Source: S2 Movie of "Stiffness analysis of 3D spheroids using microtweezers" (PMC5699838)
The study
The authors built microtweezers with two replaceable, flexible cantilevers that close like chopsticks, and track the tips optically to measure the stiffness of multicellular spheroids grown from human breast cell lines.

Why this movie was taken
It is one of the spheroid measurements, here an untreated spheroid of the cancerous breast line BT474 at day 5 of culture, held in liquid between two SU8 cantilevers. It is a single unstained optical view, imaged from below. One tweezer arm is fixed and the other is driven by a piezo actuator in 18 small steps (about 4.3 µm per step); the slow-compression protocol uses about 1 s between steps. Coloured squares are software overlays: green marks the tracked cantilever tip position with the sample present, red the position at the same step in a control run without a sample. No clock is printed. Scale bar 50 µm; by this bar the spheroid looks larger than the paper's 190 µm average, so absolute sizes are uncertain.

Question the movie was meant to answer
How do the spheroid and the cantilevers respond to stepwise closing of the tweezers, and how do tip positions compare with the no-sample reference?

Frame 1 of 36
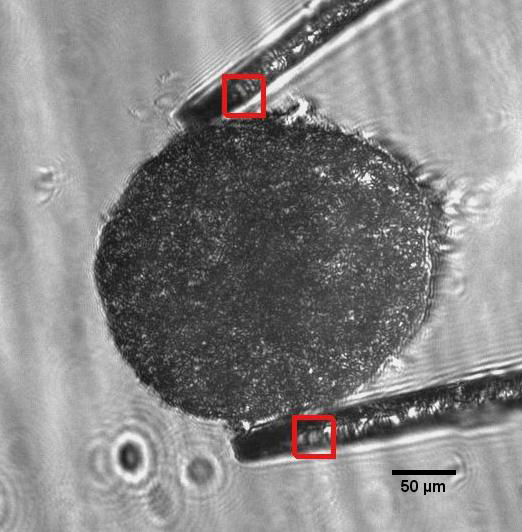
The BT474 cells have packed into a single compact, rounded tissue that can carry a load as one body. In other work these luminal breast cancer cells hold together largely through E-cadherin junctions linked to each cell's actin cortex. Resistance to squeezing should therefore come from cortical tension, adhesion, any matrix the cells have laid down and the fluid trapped between them. Without a stain none of these can be separated here: the many cell layers scatter light, so the interior is dark and speckled, and a necrotic core could be neither seen nor excluded.

The flexible cantilevers turn that resistance into a measurement. As the driven arm closes, a spheroid that pushes back should hold the tips away from their no-sample positions, and the shortfall reports force, while the narrowing gap reports deformation.

At present the spheroid sits between both arms, touching or nearly touching each near its tip, and appears essentially unloaded. Only the reference markers are visible, probably because the sample markers lie beneath them, meaning no measurable deflection yet. Its outline is smooth and curved, without clear flattening at the contacts. It is slightly wider than the gap, roughly 265 by 240 µm by the bar, which could be its natural shape or a slight preload. Ragged material on the side facing the arm bases is probably loosely attached cells or debris.

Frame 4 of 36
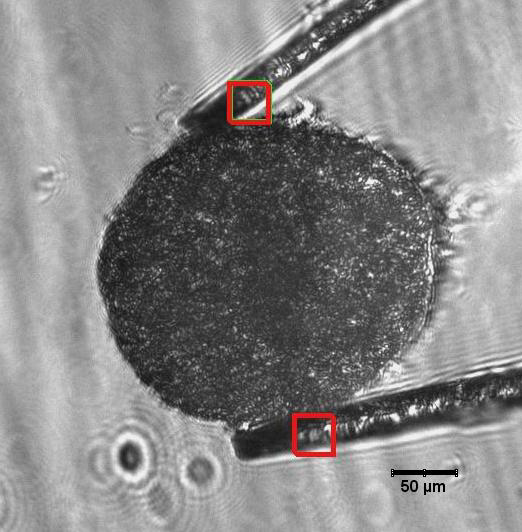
The spheroid gives way to the first steps mainly by moving as a body, with only a hint of resistance. The driven arm has advanced about 7 µm by the scale bar, carrying its contact with the tissue inward. Its sample marker now emerges beside the reference, lagging by roughly 1 µm, which is close to tracking precision.

Speckles throughout the interior turn together by about 1°, the side facing the arm bases swinging toward the fixed arm. The mass also shifts about 2 µm toward the arm bases and 2 µm toward the fixed arm, with no measurable strain in its core. A bright slit still separates the tissue from much of the fixed arm's inner face, so the spheroid is probably pivoting on a small contact near that tip while the driven arm drags it.

The fixed arm creeps inward by 1–2 µm, but its no-sample reference does the same, so the tissue is probably not pulling it.

The remaining yielding is probably local, with surface cells flattening under the driven tip and loose contacts closing before the whole cell mass is strained. Over a few seconds at most, active cortical remodelling is likely to contribute less than passive deformation.

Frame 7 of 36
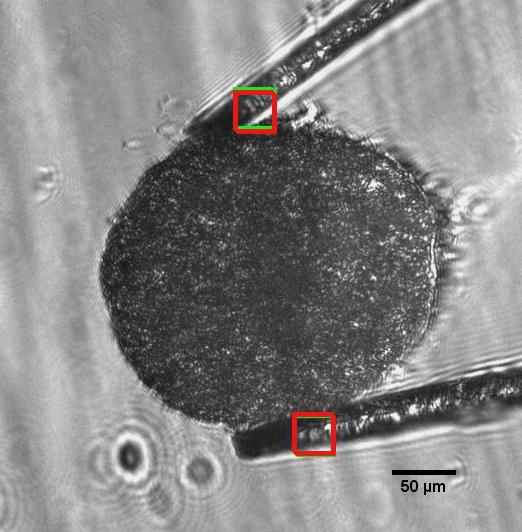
The spheroid is now pushing back measurably, yet it is still carried along more than it is compressed. While the driven arm's no-sample reference advances by about 8 µm, the arm pressing on tissue advances about 7 µm, so its lag grows from about 1 to 2–3 µm. More of the motion now bends the cantilever, plausibly because a broader patch of cells shares the load; the tissue itself need not have stiffened.

Speckles through the interior, both free flanks and the cells near the fixed arm all shift together, about 2 µm toward the arm bases and 2 µm toward the fixed arm. The core shortens by only about 0.2%. Cell–cell junctions therefore hold the spheroid together as it moves, and the difference between tip and tissue motion is probably absorbed close to the driven contact.

The slit beside the fixed arm narrows as the tissue seats against it. Marker separation there is still about 1 µm at most, too small to establish deflection. Drag from the liquid or friction with the dish could supply some of the resistance. Bulging out of the image plane or fluid loss would be invisible here.

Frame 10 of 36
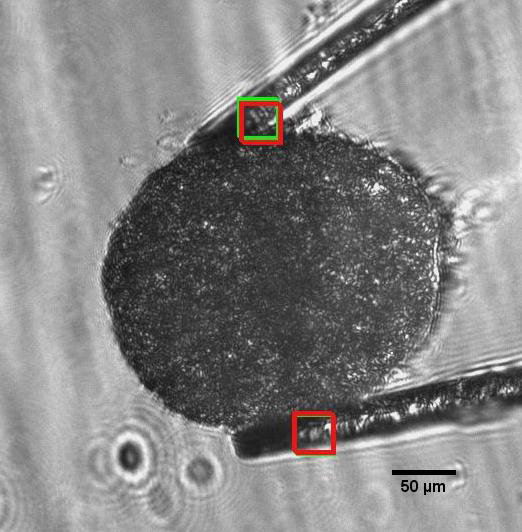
The spheroid stays under rising load, and its interior begins to be compressed as well as moved. The driven arm's no-sample reference advances by roughly 10–11 µm and the arm on the tissue by about 8 µm, so its lag grows from 2–3 to 4–5 µm. This modest rise gives no firm evidence that the tissue is stiffening.

The whole mass, flanks included, moves about 3 µm toward the fixed arm and 2 µm toward the arm bases. On top of this, speckles nearer the driven arm move more than those near the fixed arm. The core therefore shortens by about 0.7% and widens by about 0.4%, a small strain passed through connected cells. Cells are probably flattening and shearing at their junctions, with no visible rupture or shedding, and much of the yielding remains close to the contacts.

The bright slit along the fixed arm has now closed, so the tissue appears seated over a longer stretch of that arm. The arm still shows no reliable deflection from its reference. Incomplete seating until now, friction with the dish, or a stiffer or differently loaded arm could each explain this; the frames cannot decide.

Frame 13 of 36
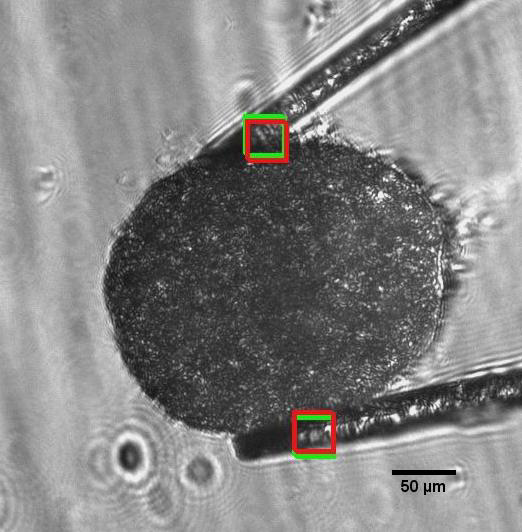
The spheroid now transmits enough load across its whole width to push the opposing arm aside. At the fixed arm the sample marker separates progressively from its reference, from about 1 to 3–5 µm, and the cantilever itself shifts outward by about 2 µm. The fixed arm is therefore flexible and carries a measurable reaction. The onset follows the closing of the slit beside that arm, so the tissue has probably only now seated firmly; friction may also have taken up earlier load.

The steps are also larger: the driven reference now closes by about 4–6 µm per frame, 15 µm in all, against 14 µm for the arm on the tissue, so the lag rises only to about 5 µm. Allowing for the fixed arm's retreat, the gap narrows by about 11 µm.

The whole mass is carried about 6 µm toward the fixed arm. Its core shortens by about 1.5% and widens by about 0.9%, and the flank nearer the arm bases moves 3 µm outward against less than 2 µm for the opposite flank, the first sign of spreading. Cells and trapped fluid are probably rearranging, with the outline intact. Because closing was larger, added viscous resistance cannot be separated from elastic stiffening.

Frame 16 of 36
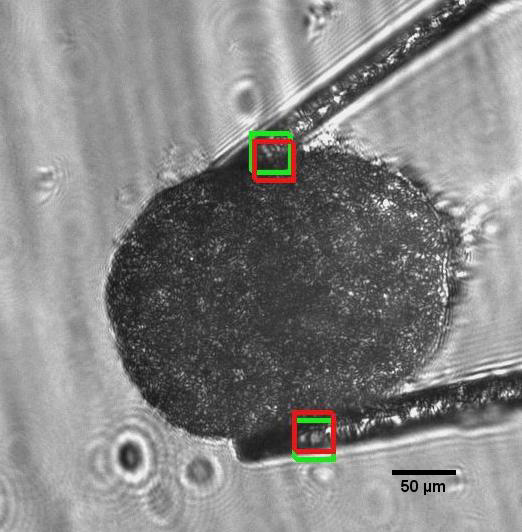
The spheroid is now clamped between two bending arms, and it spreads sideways more clearly while still being pushed toward the fixed arm. The driven reference closes by 15–16 µm and its arm on the tissue by about 15 µm, so the lag rises from about 5 to 6–7 µm. The fixed arm's separation grows from about 3–5 to 5–6 µm. The two deflections are similar, as expected if load now passes through the cell mass to arms of similar stiffness, supporting the idea of late seating.

Allowing for the fixed arm's retreat, the gap narrows by about 12 µm, but the core shortens by only about 1.8% while widening by about 1.4%. Most of the yielding is therefore near the contacts, and in plane the core spreads almost as much as it shortens. The whole mass moves about 6 µm toward the fixed arm. The flank nearer the arm bases moves about 4 µm outward while the opposite flank follows by about 2 µm, and the surface beside the driven tip is straighter. Cells and fluid are probably being displaced toward the wider part of the wedge, with junctions holding, since no split appears. Rising force with rising strain does not by itself show stiffening.

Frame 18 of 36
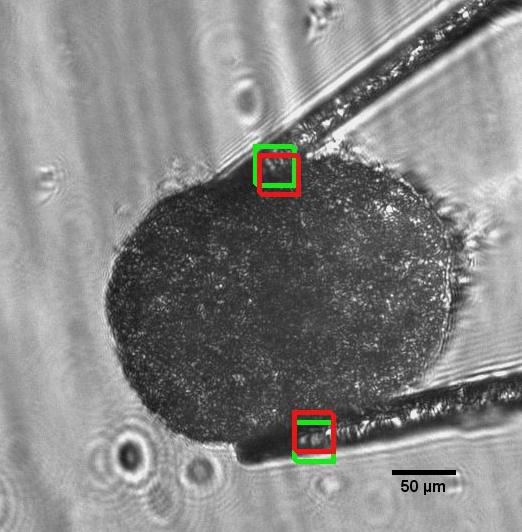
The spheroid carries its highest load so far, and the force passes almost evenly through it to both arms. The driven reference closes by about 12 µm over two similar steps and its arm on the tissue by about 10–11 µm, so the lag rises from 6–7 to 7–8 µm. The fixed arm's separation rises from 5–6 to 6–8 µm. This near match strengthens the view that one compressed cell mass links two similarly stiff springs.

The tissue still accommodates roughly three quarters of the closing, and the gap narrows by about 8–9 µm. A bright patch of cells below the driven arm moves about 5 µm, but so do the centre and both flanks, so most of this is the spheroid being pushed bodily toward the fixed arm. The core itself shortens by about 1.3% and widens by about 1.1%, leaving most of the deformation beside the two contacts. The flank near the arm bases advances 2–3 µm while the opposite flank hardly moves along that direction, suggesting that spreading is replacing sliding toward the bases. Cells are probably elongating across the squeeze, with junctions transmitting tension; the outline stays intact. Neither stiffening nor stress relaxation can be separated here.

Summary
The spheroid behaves as one soft, connected tissue held between two springs. In frame 1 it is essentially unloaded and touches the fixed arm only near its tip. Over the first steps (frames 1–4) it turns by about 1° and shifts as a body, with no measurable strain in its core. By frames 4–7 the driven tip lags its reference by 1 to 3 µm. A slit beside the fixed arm closes by about frame 10, and load then becomes visible there. By frame 18 both arms are deflected about 7 µm, after roughly 68 µm of reference closing at the driven arm and 50–53 µm of gap narrowing. Meanwhile the spheroid's centre has moved about 24 µm toward the fixed arm and 12 µm toward the arm bases. Its core has shortened by only about 5% and widened by about 4%, so most of the closing is taken up near the contacts. The outline stays intact.

Cell flattening, junction shear and fluid displacement probably accommodate the squeeze, but none is resolved here. No clock is printed. If each frame is about one 1 s step, loading took under half a minute. The second half of the file (frames 19–36) repeats frames 1–18, so the jump back to the open position is not a release, and recovery and relaxation were not recorded.

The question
The movie answers this partly. Under stepwise closing, the spheroid yields to most of the motion and returns a growing force. The driven tip falls behind its no-sample reference progressively (frames 4–18). The fixed tip follows its reference, both creeping inward by about 3 µm, until about frame 10, then is pushed outward (frames 11–18). The near-equal final offsets suggest balanced loading of similarly stiff arms. The spheroid and its contacts take up roughly four-fifths of the closing, so together they are softer than either cantilever. Part of that is seating and local indentation, which would make the tissue look softer than it is. Absolute stiffness needs the cantilever calibration. The reference steps also grow, from about 2 to 6 µm, and the two companion spheroid movies show the same growth. With sliding, uneven contact and uncertain step timing, this prevents separation of elastic from viscous resistance. Strain stiffening is not demonstrated.

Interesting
1. The spheroid loads the driven arm well before the fixed arm (frames 7–10), and the fixed arm responds only once the slit beside it has closed. Late seating is the likeliest reading, but friction with the dish could carry some of the missing force. An imbalance also appears with the T47D and MCF10A spheroids, where the fixed arm deflects far less than the driven one. Lifting the spheroid off the floor or using a non-adhesive coating would test it.

2. The tissue sinks onto the fixed tip. Its margin beside the free end moves about 20 µm, while the tip ends only about 2–4 µm from its starting position (frames 1–18). Most of this is the whole spheroid being pushed across, first closing the slit and then probably indenting around the tip, although overlap in depth could mimic indentation. I am sure of the motion and less sure of the indentation. Side-view imaging with labelled membranes would show whether cells deform or exchange neighbours.

3. The gap narrows by about a fifth, yet the core shortens by only about 5%. Its widening of about 4% nearly balances that shortening in plane, so large fluid loss from the core is not needed, though out-of-plane change is unseen. The strain seems concentrated where the narrow tips press. Volumetric imaging during hold and release, with a dye in the intercellular fluid, would show how cells and fluid share it.

